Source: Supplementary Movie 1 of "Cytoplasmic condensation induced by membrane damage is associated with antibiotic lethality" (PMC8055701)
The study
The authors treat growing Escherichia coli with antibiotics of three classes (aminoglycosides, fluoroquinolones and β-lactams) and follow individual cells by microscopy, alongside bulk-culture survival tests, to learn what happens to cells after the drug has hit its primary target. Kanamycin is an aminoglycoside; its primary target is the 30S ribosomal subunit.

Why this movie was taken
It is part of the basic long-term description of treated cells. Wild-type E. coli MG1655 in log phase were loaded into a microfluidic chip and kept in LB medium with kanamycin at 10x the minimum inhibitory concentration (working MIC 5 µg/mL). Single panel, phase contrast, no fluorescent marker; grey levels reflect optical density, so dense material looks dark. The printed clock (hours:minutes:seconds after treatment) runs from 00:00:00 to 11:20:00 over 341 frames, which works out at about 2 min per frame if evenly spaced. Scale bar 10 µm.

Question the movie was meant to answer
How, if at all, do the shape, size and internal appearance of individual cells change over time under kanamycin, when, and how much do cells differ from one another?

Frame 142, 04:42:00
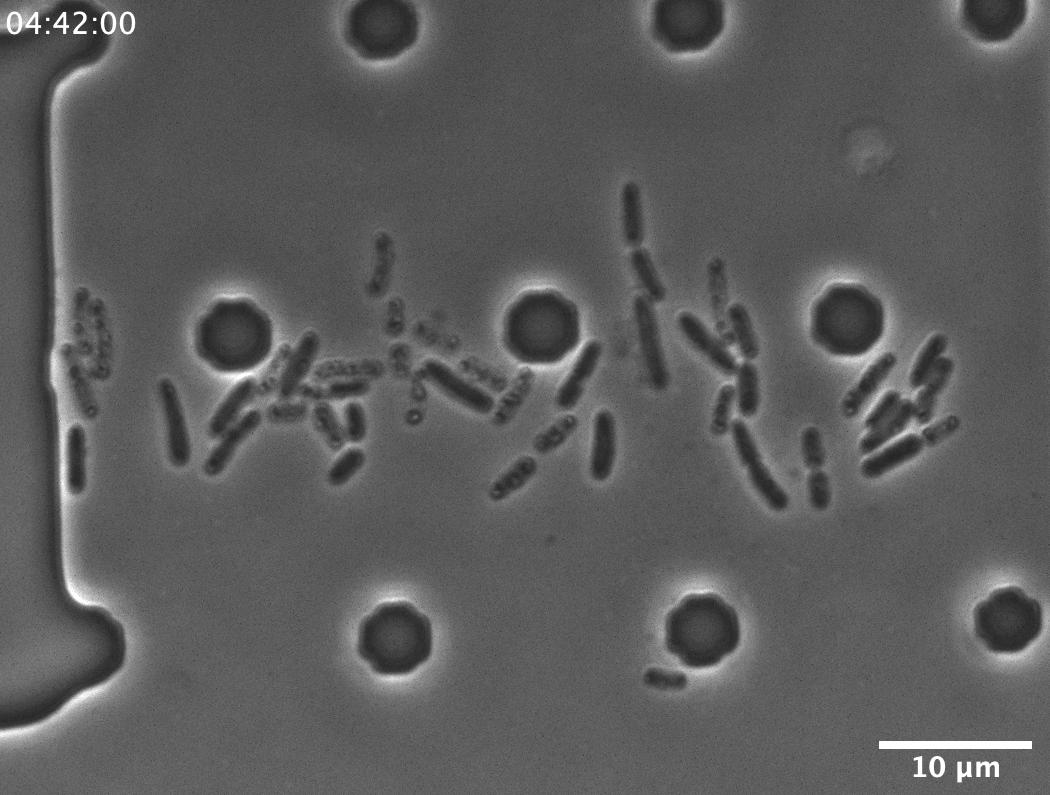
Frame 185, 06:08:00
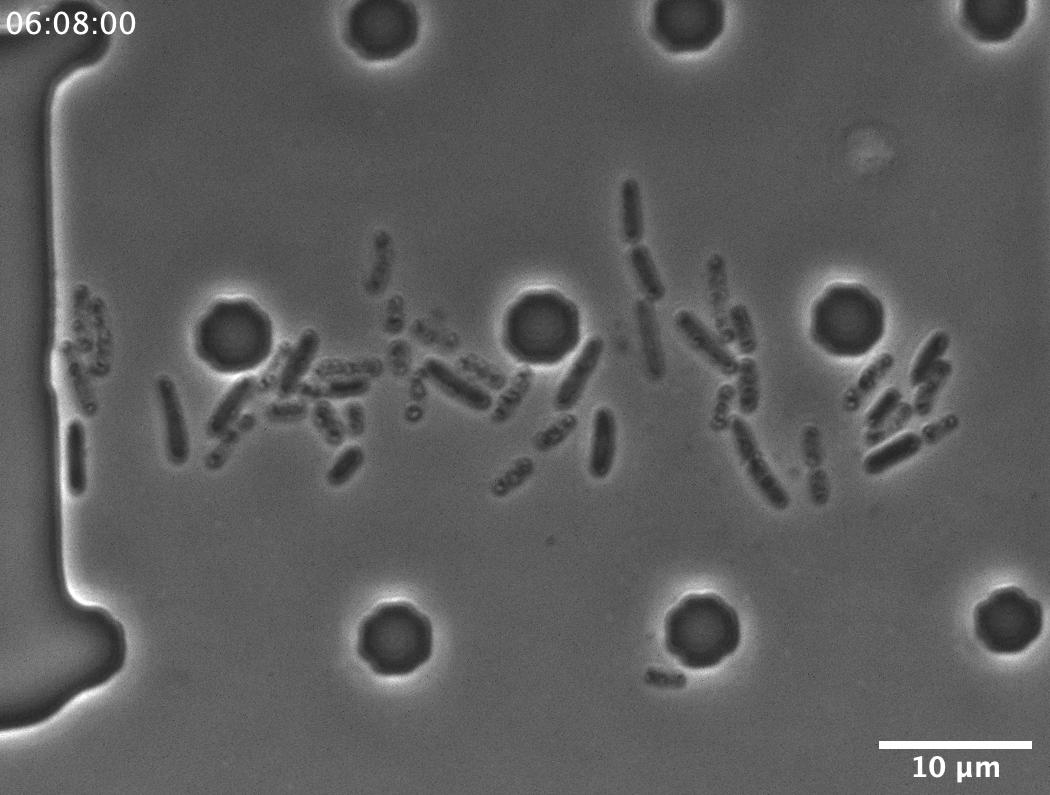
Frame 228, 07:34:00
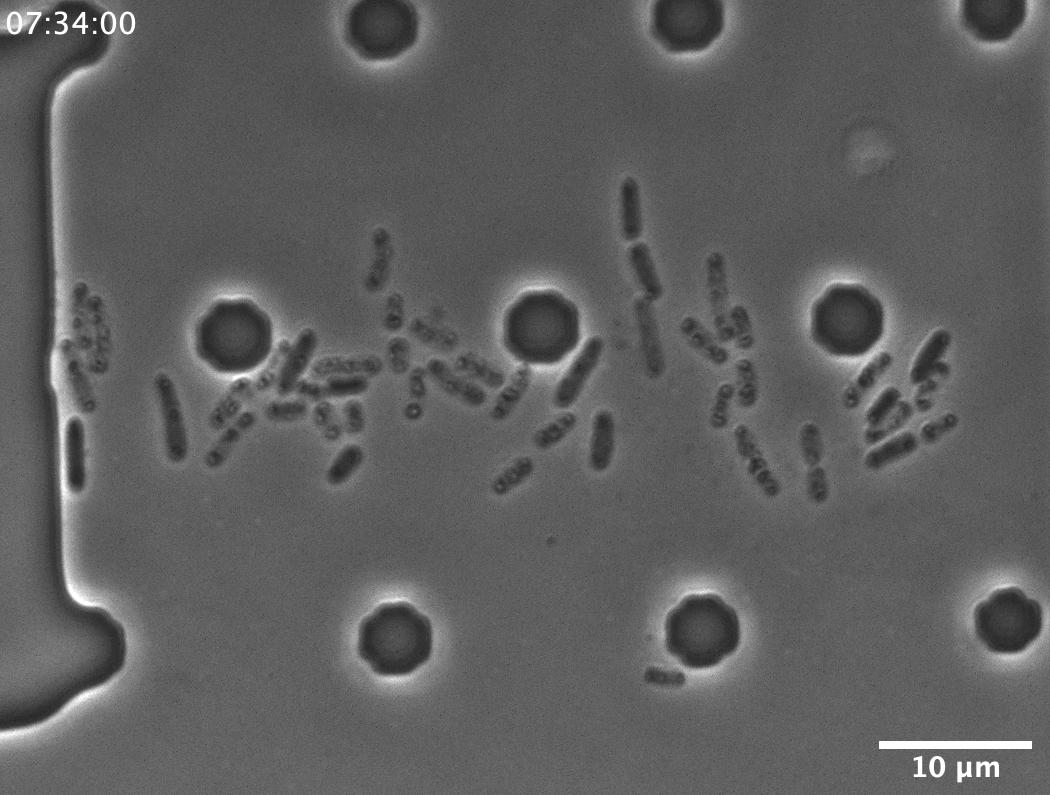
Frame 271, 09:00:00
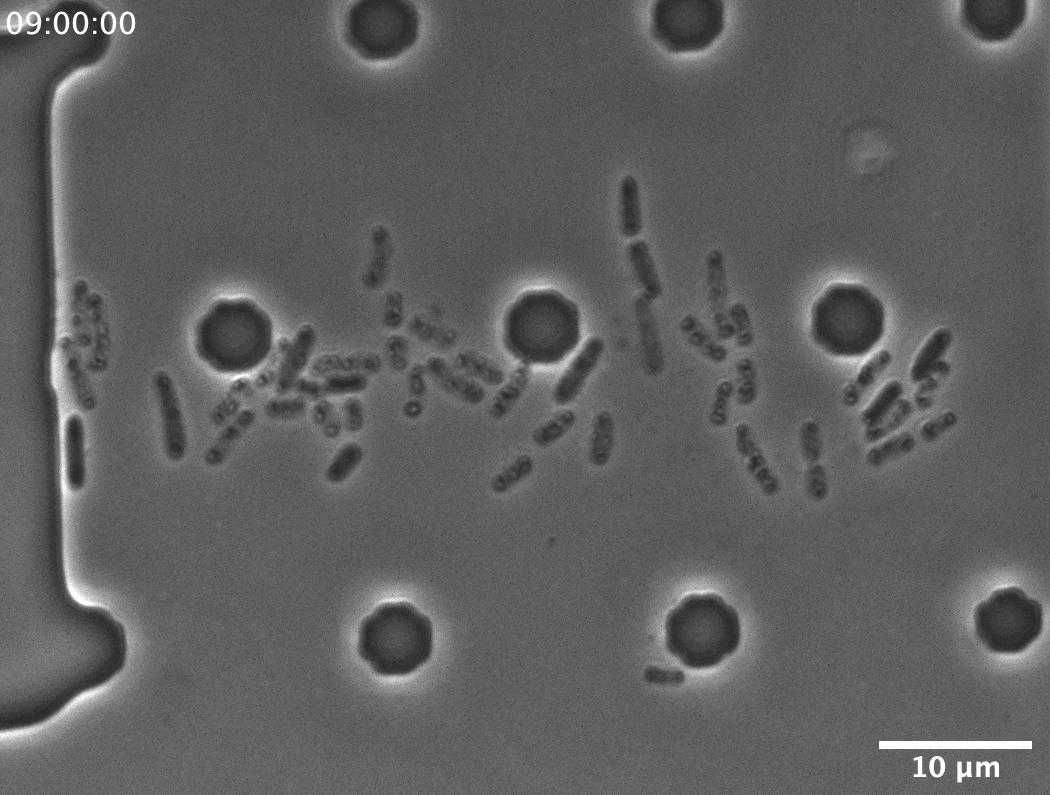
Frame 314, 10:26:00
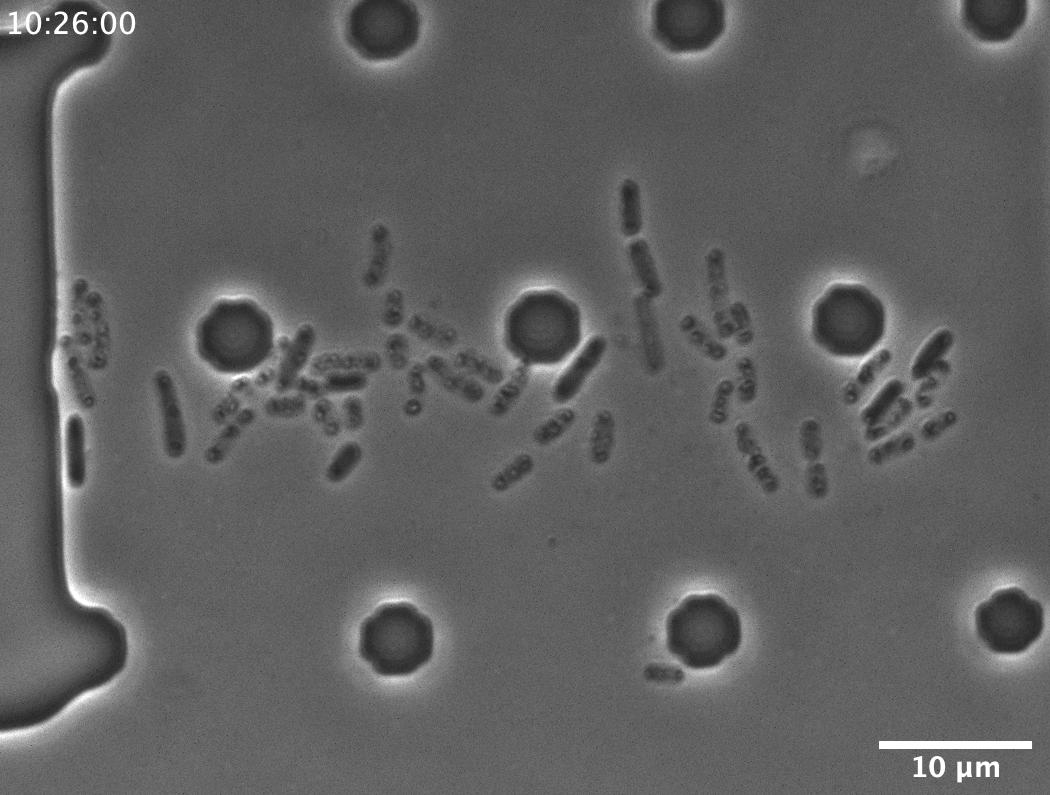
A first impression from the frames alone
One kanamycin-arrested cell contracts and refills several times over more than four hours without emptying. Seen: the rod draws into two dense halves around a light midcell gap and fills out again at about 4:42-5:30 (two episodes), 8:10-8:14, 8:26-8:56 and 9:02-9:14. Each switch takes one or a few frames, the outline shortens only a little, neighbours do not change in step, and the cell is still dense at 11:20. Known: a protoplast retracting from its wall needs an osmotic difference across the inner membrane. Inference: the membrane fails and recovers, or a channel or ion balance toggles, so condensation is not always a point of no return. Splitting at midcell suggests the ends stay anchored to the wall while the middle, perhaps an unfinished septum, gives way. The several-hour quiet spell between bouts is also unexplained.

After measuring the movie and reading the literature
A drugged bacterium repeatedly deflates and refills
Under kanamycin, one E. coli cell in the movie repeatedly shrinks away from its wall, leaving a clear gap near its middle, and fills out again over more than four hours, although the source paper treats this kind of collapse as irreversible.

In 1 of 34 dark objects followed through the kanamycin movie, the cell body pulls off its wall and refills in four clear bouts. What drives this is untested: the movie has no membrane, ion or voltage label, no z-stack and no fate test.

The rod lies beside the central pillar. From 4:42 it contracts and a light gap opens near midcell; it refills, then repeats this at 8:10, 8:26 and 9:02, and is still filled at 11:20. The first reader's frames are right. Between frames 238-245 and 254-268 dark area falls 23% while the remaining material darkens about 15%. Wall length falls from 76.4 to 71.0 px in the first bout and returns to 75.4. Frame repetition, drift and focus do not explain it, and neighbours do not follow. Rolling is unlikely, since both ends retract as density rises, but only a z-stack would exclude it.

Several measurements limit the claim. In later bouts the body refills but the wall stays short, ending about 10% below its starting length, so recovery of turgor is supported for the first bout only. Integrated darkness dips about 9-12% in the gaps. The long silence is under two hours. A second cell darkens and relaxes twice without a gap, and one rod in the washout movie resembles it weakly, but no other movie shows the full cycle, and four of the five opened could not test it.

The source paper's labels show such gaps to be widened periplasm (Fig. 1), and its mean condensation time and shortening are comparable (Fig. 2). Its leak model runs one way, its scheme has no arrow back to the turgid state, and its totals count cells that were ever condensed. It reports length oscillations before condensation and suggests swell-burst cycles (Fig. 3); no swelling preceded the collapses here, within 2-min sampling. Its one reversal needed an osmotic shock and ciprofloxacin (text; Fig. 7). Supplementary Fig. 6 shows a low potassium signal in condensed cells, so refilling would need solute regain or passive colloid-osmotic swelling; the movie cannot choose.

The nearest outside paper opened, PMC7406350, reports irregular calcium transients, uncoordinated between neighbours, in kanamycin-treated E. coli. An intermittent leak or ion event would join the two, as inference.

Verdict: real, cell-autonomous, reversible plasmolysis in one cell; new is the spontaneous refilling. Regained volume is not regained viability. Next: fast imaging with cytoplasmic, membrane and calcium labels, then washout.

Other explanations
1) Rolling or tilting of a bent or septated rod, 0.05. For: one cell only, beside a pillar, gap one-sided at frame 275; not tested by z-stack. Against: area falls while darkness rises, both ends retract, blocks keep their axis, a filled-but-shortened state exists (142-145, 149-156).
2) Chip-wide osmotic change, 0.02. Against: neighbours do not follow. A change local to the pillar is not excluded, 0.02.
3) Focus, drift, halo or splice, 0.01. Against: a check.
4) Daughter cells parting, 0.02. Against: the gap closes repeatedly; a bridge remains at 275. An unfinished septum may still set gap position; untested.
5) Passive colloid-osmotic refilling of a leaky, dying cell: about 0.3 as a mechanism within the volume-change reading. For: later refilling does not restore wall length, integrated darkness declines from about 49,000 to 42,500 before the second bout. Against: bout 1 restores length almost fully.
6) Swell-burst cycles as suggested by the paper: about 0.2 as mechanism. Against: no swelling seen before collapse.

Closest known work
PMC8055701 (source, opened): same drug and movie; oscillating length before condensation, forced osmotic reversal in ciprofloxacin cells. New here: spontaneous gap-and-refill after a visible condensation, in 1 cell.
PMC7406350 (opened by passages; nearest outside paper): kanamycin-treated E. coli show large, non-oscillatory calcium transients uncoordinated between neighbours from about 2 h, lasting over 48 h, correlated with inability to regrow. Same drug, irregularity and cell autonomy. It measures calcium/voltage; no returned passage described plasmolysis. Left as new: visible volume loss and regain; the link between the two is untested.
PMC3325977 (not opened; abstract opening only): E. coli volume loss and recovery after imposed hyperosmotic shock; here no external cause is seen.
PMC6338858, PMC5509375 (not opened): LL-37 acting on single E. coli cells; PMC8372035 (not opened): beta-lactam lysis mechanics.

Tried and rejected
The length panel of a check jumped to the cell below after frame 225; discarded, replaced by a check. The step detector (266 hits) also catches movement, drift and contacts and gives no usable frequency; a check kymographs supply the count instead. In a check object 6 (741,334) has a brief pale band at about 156-163 and object 25 (604,451) flickers at its ends; neither shows a repeated midcell gap, so neither is counted. The segmentation missed some cells, including the second candidate (290,366). Excursion search in Movie 4 was swamped by growth; only hand-checked cells count, and checked rods (561,755) and (250,880) showed no clear toggling. Movie 10 gave only global jumps near frame 529. Other main-movie candidates looked like one-way changes, shifts or contacts. First registration failed, rerun in a check.

